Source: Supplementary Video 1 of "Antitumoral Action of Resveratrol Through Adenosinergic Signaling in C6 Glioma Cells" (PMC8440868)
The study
The authors treat cultured rat C6 glioma cells with resveratrol (RSV), a plant polyphenol, and with drugs that activate or block adenosine receptors. They measure cell number, viability, caspase-3 activity, cell cycle, and the enzymes that make and break down adenosine.

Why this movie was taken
It is part of the basic dose-response description of RSV on these cells; cells were counted from such recordings every 3 h. Live phase-contrast imaging in greyscale, with no fluorescent marker, 20x objective, 37°C and 5% CO2. After an opening text card there are six labelled panels: top row control, 0.1 and 1 µM RSV; bottom row 5, 10 and 100 µM RSV. One image every 2 min for 24 h from the start of treatment. Each panel has its own clock (apparently h:min:s) and 100 µm scale bar; in the last frame two clocks read just after 00:00:00, probably because they roll over at 24 h.

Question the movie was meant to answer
How do the number, shape and behaviour of the cells in each panel change over 24 h, and do they differ between RSV concentrations?

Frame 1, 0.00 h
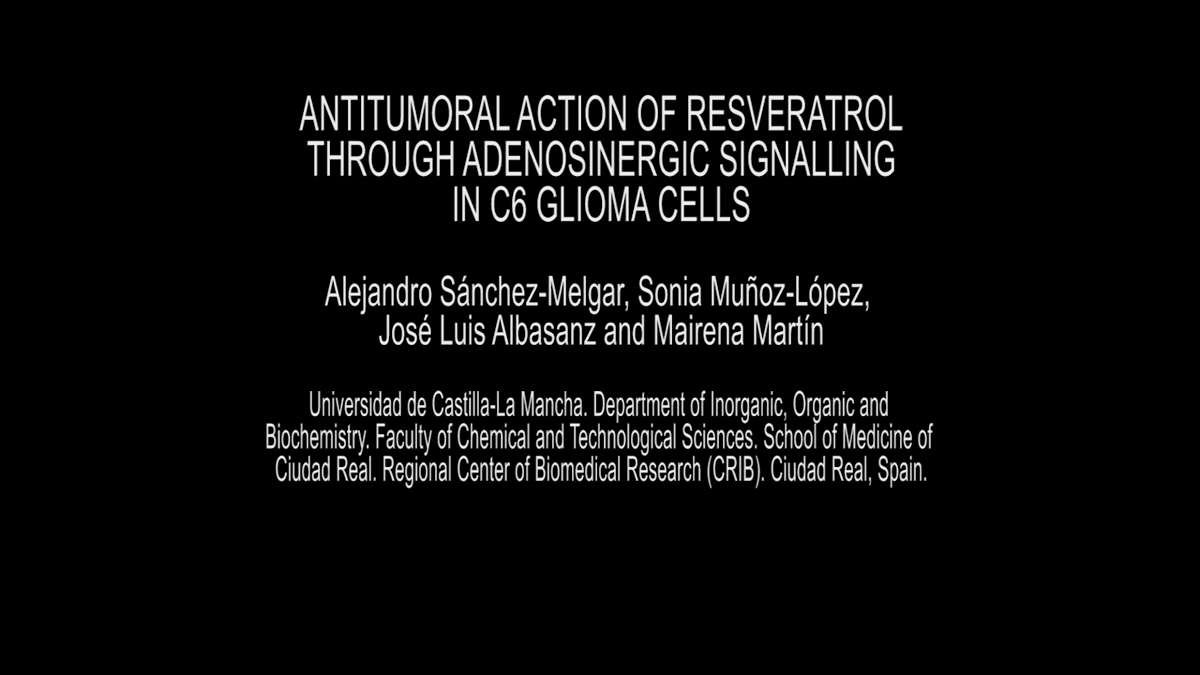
C6 glioma cells are a rat astrocyte-like tumour line that grows attached to the dish. In culture they generally spread and crawl on actin-rich processes, then round up for mitosis and respread as two daughters, doubling roughly once a day, so 24 h should capture about one cell cycle. They also make, release and break down adenosine: ecto-nucleotidases such as CD73 produce it from AMP outside the cell, adenosine deaminase removes it, and A1 and A3 receptors lower cAMP while A2A and A2B raise it. Resveratrol, a polyphenol with many reported targets, might act through this loop, or through others such as sirtuins, redox balance or DNA replication.

The recording asks how dose alters division, survival and shape. Slower growth could mean cell-cycle arrest, death or detachment, which phase contrast can partly separate: a bright round cell that splits is mitotic, whereas one that blebs and shrinks is probably dying. It cannot report receptor signalling or caspase activity.

No cells are visible yet, because this frame is only the title card. Its wording states the authors' conclusion and is not evidence, so starting density, health and matching between the six cultures remain unknown until the panels appear.

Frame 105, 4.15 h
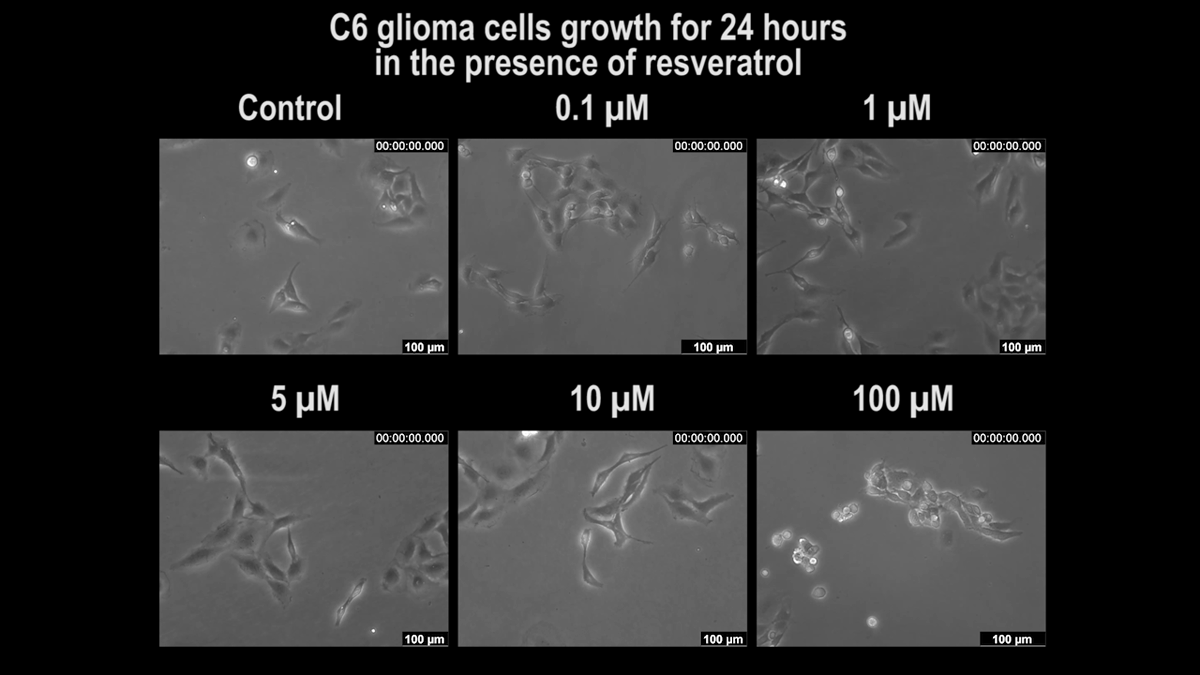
The cells are at the start of treatment: all six panel clocks read 00:00:00, so this is the baseline rather than four hours of drug response. From control to 10 µM, most C6 cells are already attached and spread, some flat and polygonal, others spindle-shaped with tapering processes, in loose groups where neighbours touch. That implies working adhesions and an actin cytoskeleton under tension. A few bright round cells, such as the one in control, could be entering mitosis, loosely attached or dying; one image cannot tell.

The 100 µM culture already differs. Many of its cells are compact, refractile and clumped, with several isolated round ones and few well-spread. Poor spreading after plating, a patchy field or a very fast effect of adding the drug could explain this, but prolonged exposure cannot.

Starting density also varies, with control sparse and 1 µM fuller, so growth must be judged against each field's own start. Sparse cells may also divide and move differently from crowded ones.

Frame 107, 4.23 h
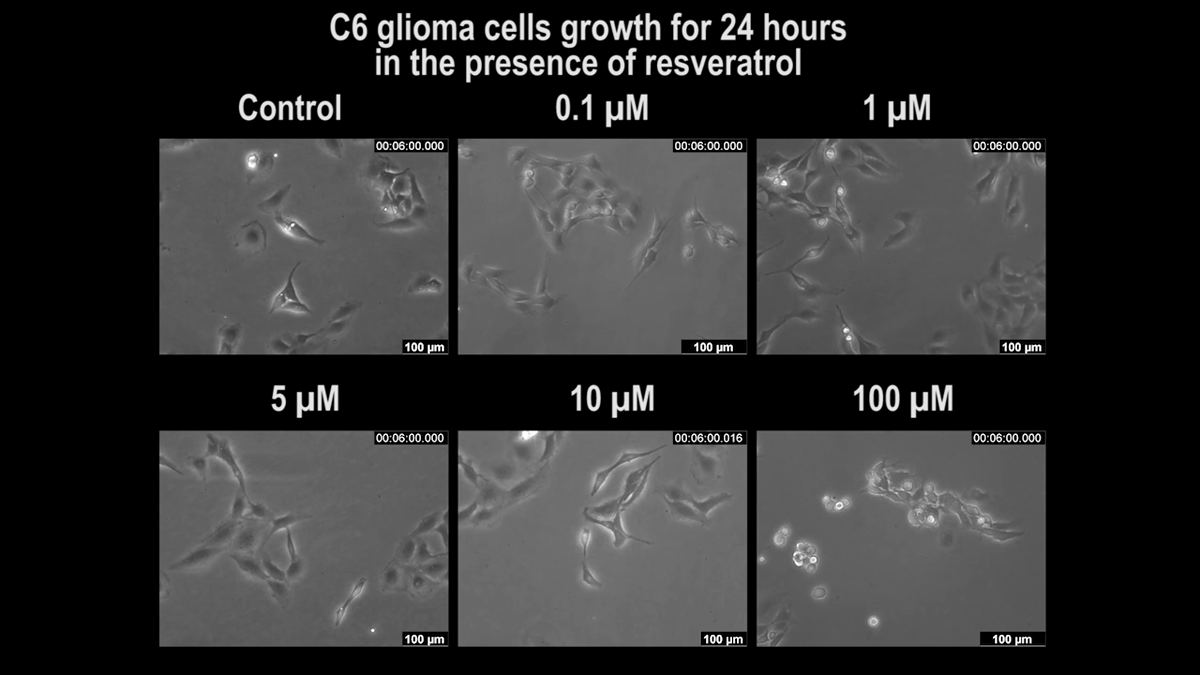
A control cell is probably dividing: the single bright round cell of the baseline is now a two-lobed body, six minutes into treatment by the panel clocks. A contractile actomyosin ring can pinch a mammalian cell on this timescale, so this favours the mitotic reading left open earlier, though large blebs on a dying cell could look similar until both lobes respread. A bright round cell low in the 1 µM field also now appears as two bodies, perhaps another division. Both cells were already round at time zero, so neither says anything about entry into mitosis under the drug.

At 100 µM, the loose groups of round cells beside the main clump turn and slip sideways, the nearest by about 20 µm, while the clump itself keeps its outline. These groups are barely anchored, probably because they have not yet attached after plating or handling. A very fast effect of RSV on membrane or cytoskeleton is possible, whereas new gene expression would be too slow. Spread cells elsewhere keep their shapes.

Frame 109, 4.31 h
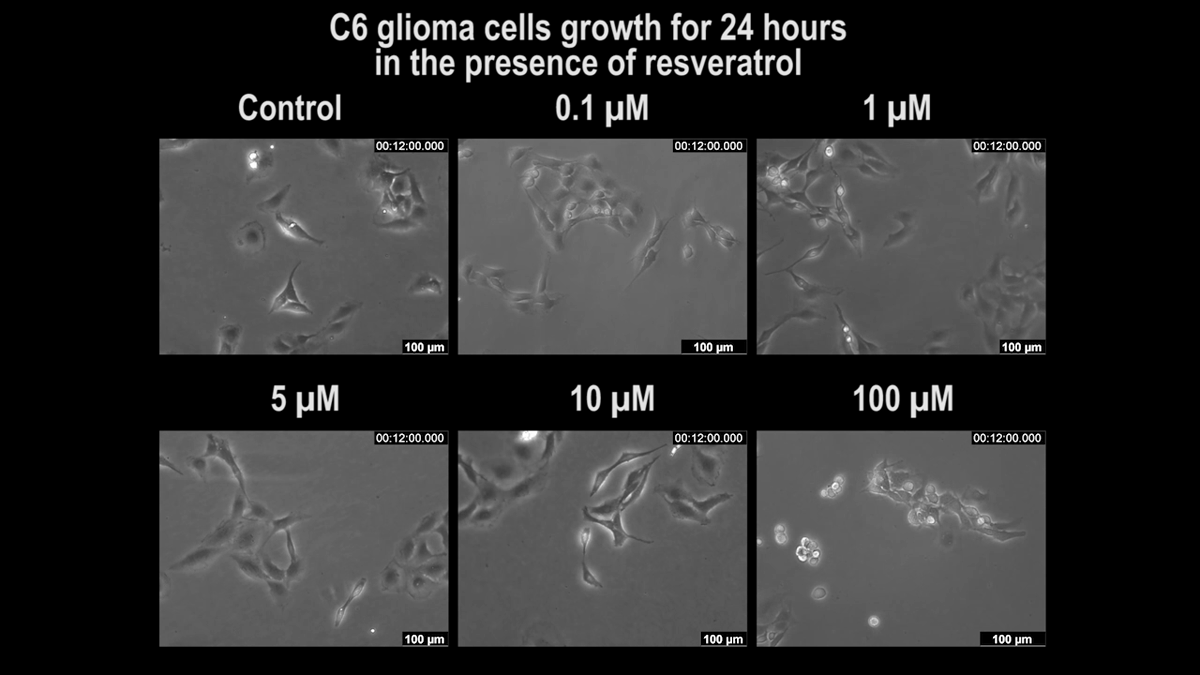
The control cell is probably finishing division. By 12 minutes on the panel clocks its two lobes have become two compact, bright bodies side by side, which fits late cytokinesis better than blebbing. Neither body has flattened yet, so the daughters have probably not rebuilt their adhesions, and respreading would be the firmer proof. The pair in the 1 µM field has drawn further apart along the elongated cell beside it, which also suits two daughters leaving cytokinesis.

At 100 µM, the small group of round cells keeps drifting and turning, now about 45 µm from its starting place, and the pair and cluster near it turn too, so these cells are weakly anchored. The main clump neither moves nor changes outline, so its cells do hold the dish.

The 10 µM cells look crisper only through refocusing; their spindle and branched shapes are unchanged. Spread cells elsewhere also hold their form, showing no rapid collapse at lower doses.

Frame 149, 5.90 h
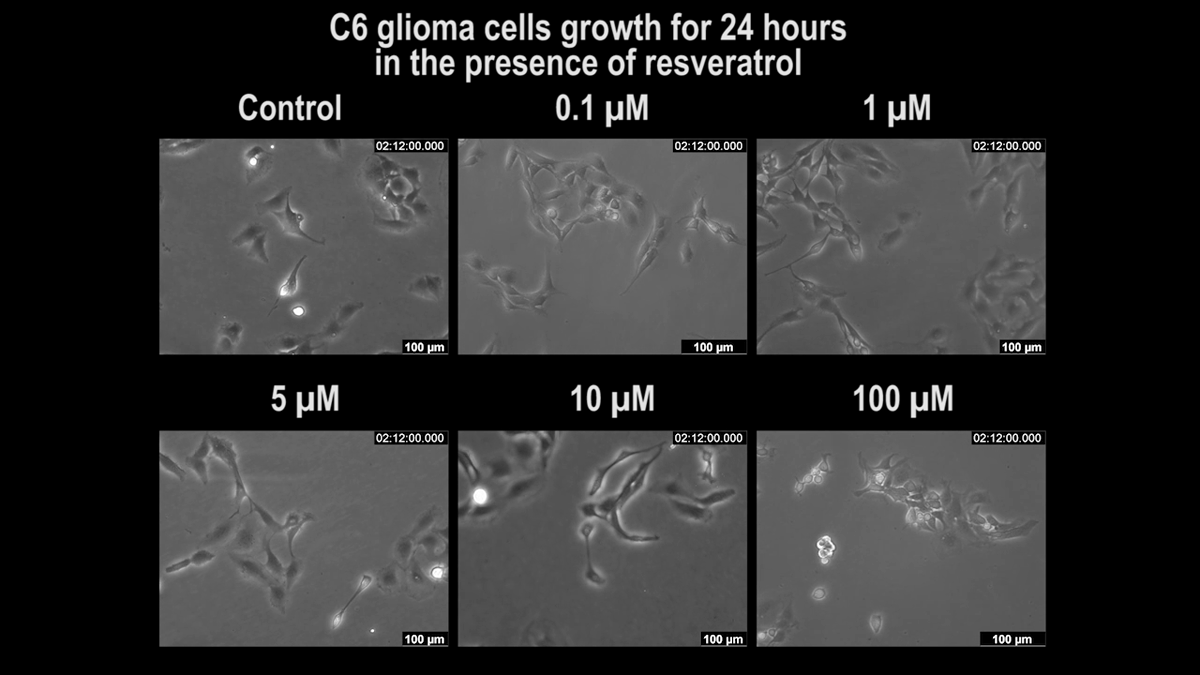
C6 cells are entering and completing mitosis up to 10 µM during the first 2 h 12 min of treatment. A flat control cell rounds up by 1:12 and has become an adjoining, spreading pair by 1:36. At 1 µM the early pair has elongated by about 0:30, and another cell rounds by 0:36 and splits by 1:00. At 5 µM a cell rounds by 1:36 and leaves two elongated cells end to end. At 10 µM another rounds and becomes a narrow, double body, and a new round cell appears; 0.1 µM also gains one. RSV up to 10 µM therefore does not immediately block mitotic rounding or division. These cells were probably already in G2, so an earlier block in G1 or S could still emerge.

The baseline control pair behaves unequally: one daughter flattens within minutes, while the other stays a compact ball on a flat neighbour, so a cell can stay round without any drug.

At 100 µM the loose group drifts about 80 µm in half an hour, then stops and sends out processes. Cells in the clump extend processes too, and the isolated round cell has dimmed and become pointed, which favours delayed attachment. One cluster remains round, and I see no clear division there, though few events are expected in two hours.

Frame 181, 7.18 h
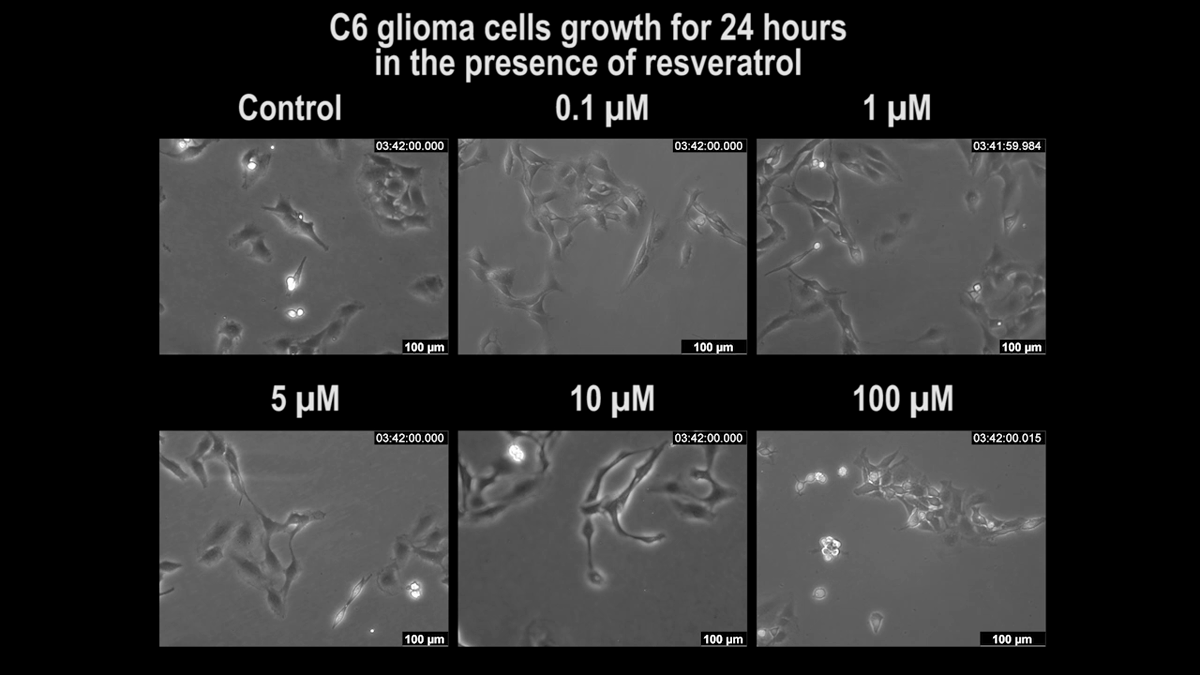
C6 cells keep completing mitosis at several doses. At 5 and 10 µM, a round cell present at 2:12 becomes lobed by 2:18 to 2:30 and is flattening by 2:42, so shape division, probably driven by an actomyosin ring, and re-adhesion together take about half an hour. In each field another cell has rounded by 3:30 and is lobed by 3:42. At 0.1 µM a round cell splits at 2:30, and its two bodies stay compact until about 3:20 before flattening into the group. These new entries show no early G2/M block up to 10 µM, though a G1 or S arrest would take longer to appear. In 1 µM, two cells round up and become double by 3:06, then lose much of their brightness, also suggesting division.

The control's round cell splits by 2:42, but its halves stay compact for an hour. Slow re-adhesion or death could explain this, so slow respreading cannot be assigned to RSV.

At 100 µM, a small group separates into brighter, rounder cells by 3:42, possibly losing grip, while the main clump still extends processes. Attachment there is uneven, so delayed attachment alone is now less convincing.

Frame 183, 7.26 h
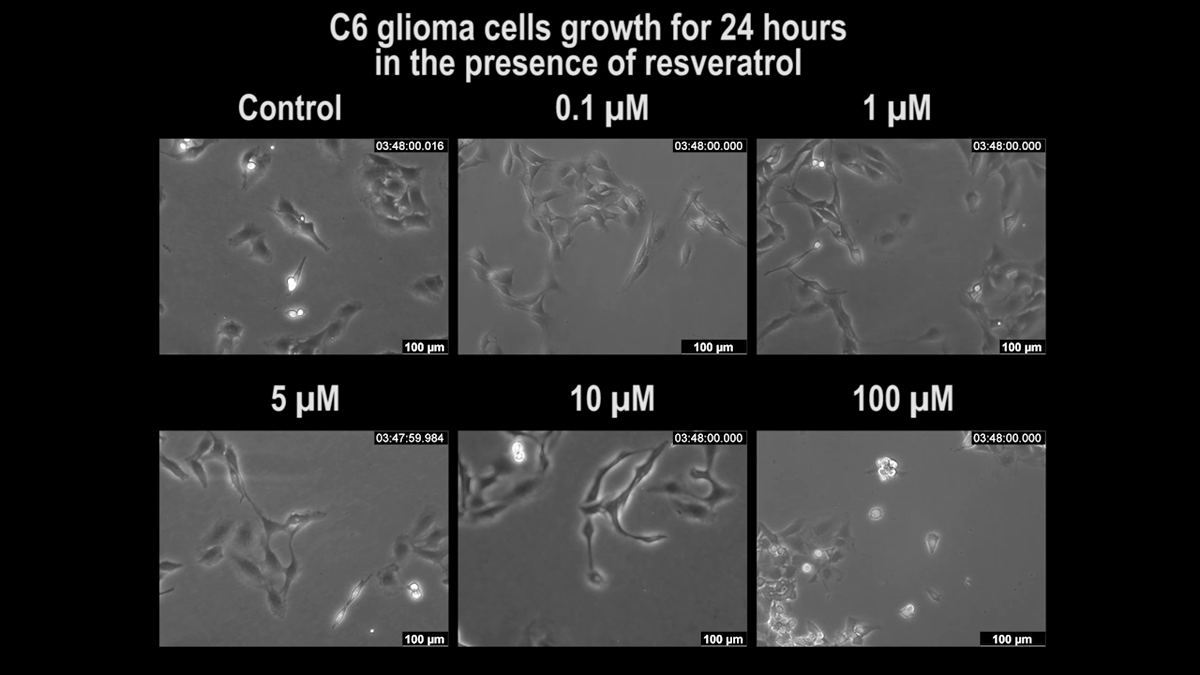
The 100 µM cells did not migrate in these six minutes. The round cluster, the isolated round cell and the pointed cell keep their shapes and spacing while moving together, so the recorded field was repositioned. Most of the main clump and the small group I thought was losing grip have left view, so their disappearance is neither death nor detachment, and cell counts across this jump are not comparable.

The newly exposed patch holds flat, spread cells beside bright round ones. Some cells therefore keep working adhesions after nearly four hours at 100 µM, which suggests that the scarcity of spread cells at baseline partly reflected a patchy field. The round ones could be mitotic, poorly attached or dying.

At 10 µM, the round cell has elongated into a probably two-lobed body, consistent with anaphase and furrowing, and the lobed 5 µM cell remains compact and probably still dividing. The control pair has not respread. Spread cells elsewhere are essentially unchanged.

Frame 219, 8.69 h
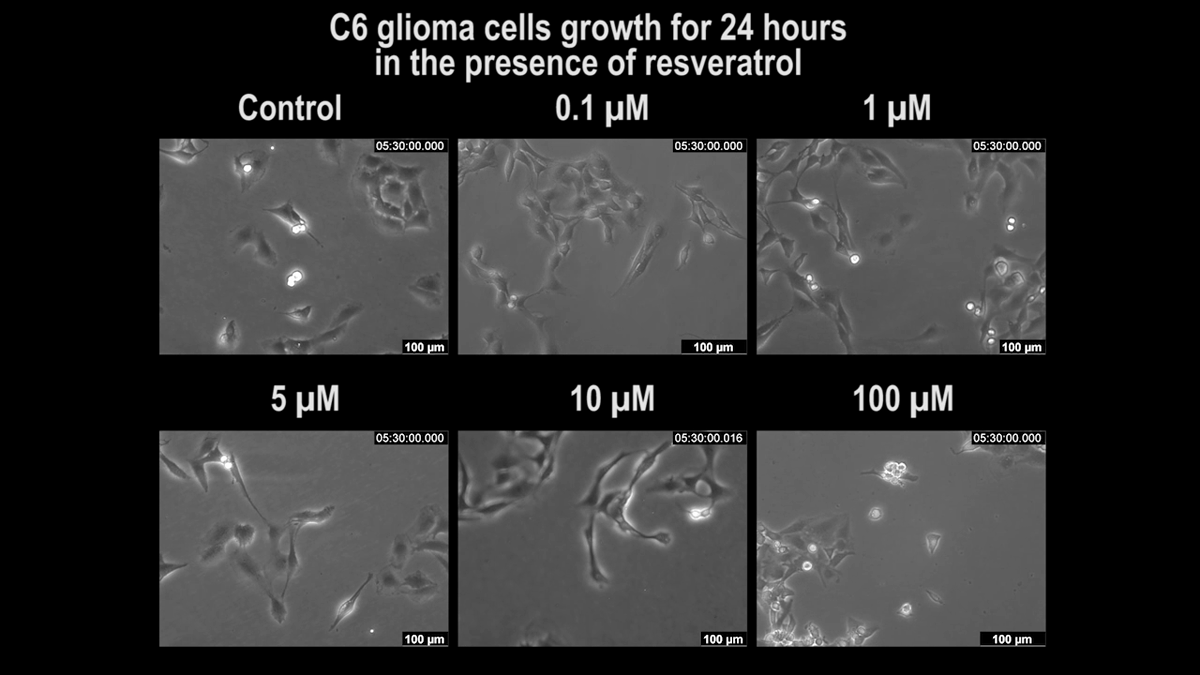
C6 cells keep cycling from control to 10 µM. At 0.1 µM another cell rounds by 5:12 and is two small bodies by 5:30. The control pair that stayed compact flattens by 4:42, so slow re-adhesion rather than death explains its delay. Other control cells also round, and one low in the field rounds by 4:06 and has respread by about 5:30. In 1 µM several cells round within the last half hour and some already look double, but that field began fuller, so this is no proof of stimulation.

At 10 µM the earlier two-lobed cell flattens by 4:42. Two more cells round, become lobed by 5:12 and begin to flatten, so entry into mitosis continues. These cells may still have passed S phase before treatment.

At 100 µM the cluster extends thin processes and starts to spread at its base, so its cells can still assemble actin and adhesions. Isolated round cells persist for over an hour without clearly splitting, which fits poor attachment or mitotic delay better than normal mitosis.

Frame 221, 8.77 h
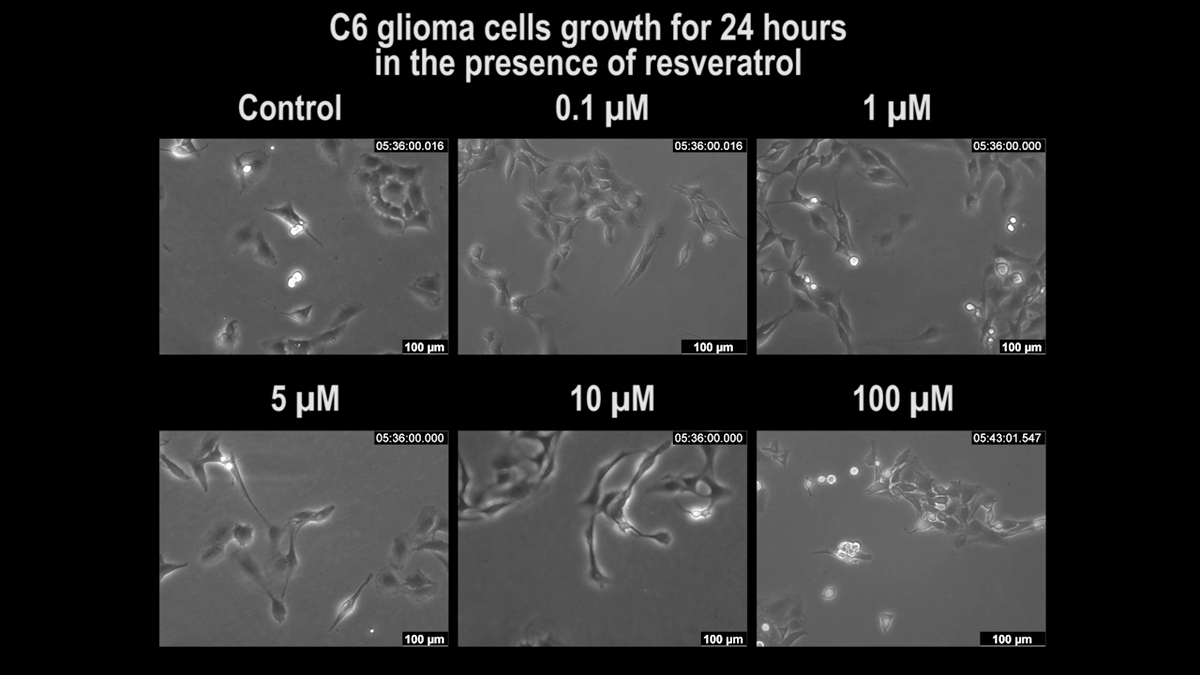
The 100 µM cells did not migrate or suddenly multiply. The round cluster, its neighbouring round cell and the pointed cell keep their spacing while shifting together, so the field was repositioned again, and this panel's clock jumps 13 minutes while the others advance six. Counts across the jump are not comparable.

The move returns what is probably the original main clump to view. Many of its cells, compact and refractile at baseline, are now flatter, angular and joined by processes. They have built adhesions and actin-based extensions during almost six hours at 100 µM, which strengthens delayed attachment as an explanation for their early shape and argues against rapid general toxicity. A row of bright round cells beside them, probably the small group seen earlier, remains on the dish, so loss of grip has not become clear detachment.

In control, a round cell is now more distinctly two-lobed, consistent with cytokinesis. At 1 µM the paired bodies remain compact, so respreading is still unproven. Spread cells elsewhere barely change.

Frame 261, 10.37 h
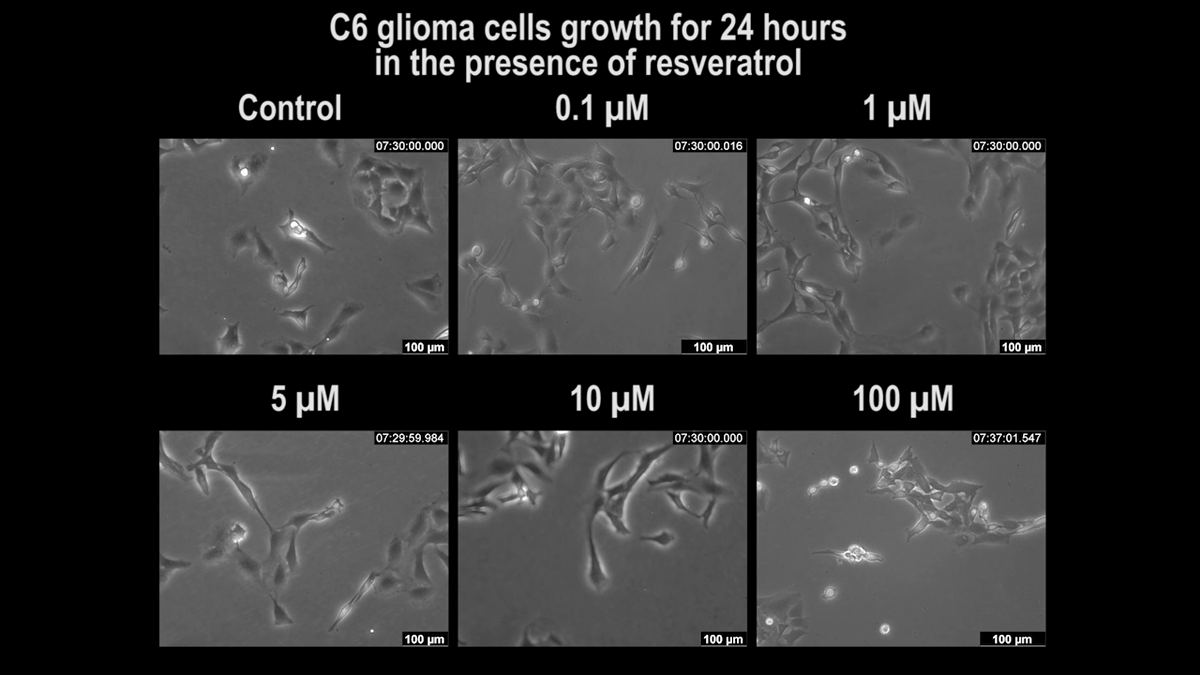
C6 cells keep dividing and re-adhering up to 10 µM, while a pointed cell at 100 µM rounds but does not split. At 5 µM a cell at the end of a process rounds by 6:00, is double by 6:36 and soon elongates. At 10 µM one cell rounds by 6:00 and has flattened by 6:36; another is bright at 7:00, lobed at 7:06 and mostly flat by 7:30. The compact pairs at 1 µM have largely respread, which strengthens their mitotic reading. The control pair flattens unequally, one daughter well before the other. Several new round cells at 0.1 µM may be entering mitosis.

At 100 µM the pointed cell is round by 6:07 and stays single for about 90 minutes, longer than most divisions here. Mitotic delay, lost adhesion or early death could explain this. The neighbouring cluster lengthens its processes, probably by actin assembly and new adhesions, so one dose produces opposite behaviours. The persistent round cells neither divide nor respread, and no clear division appears there.

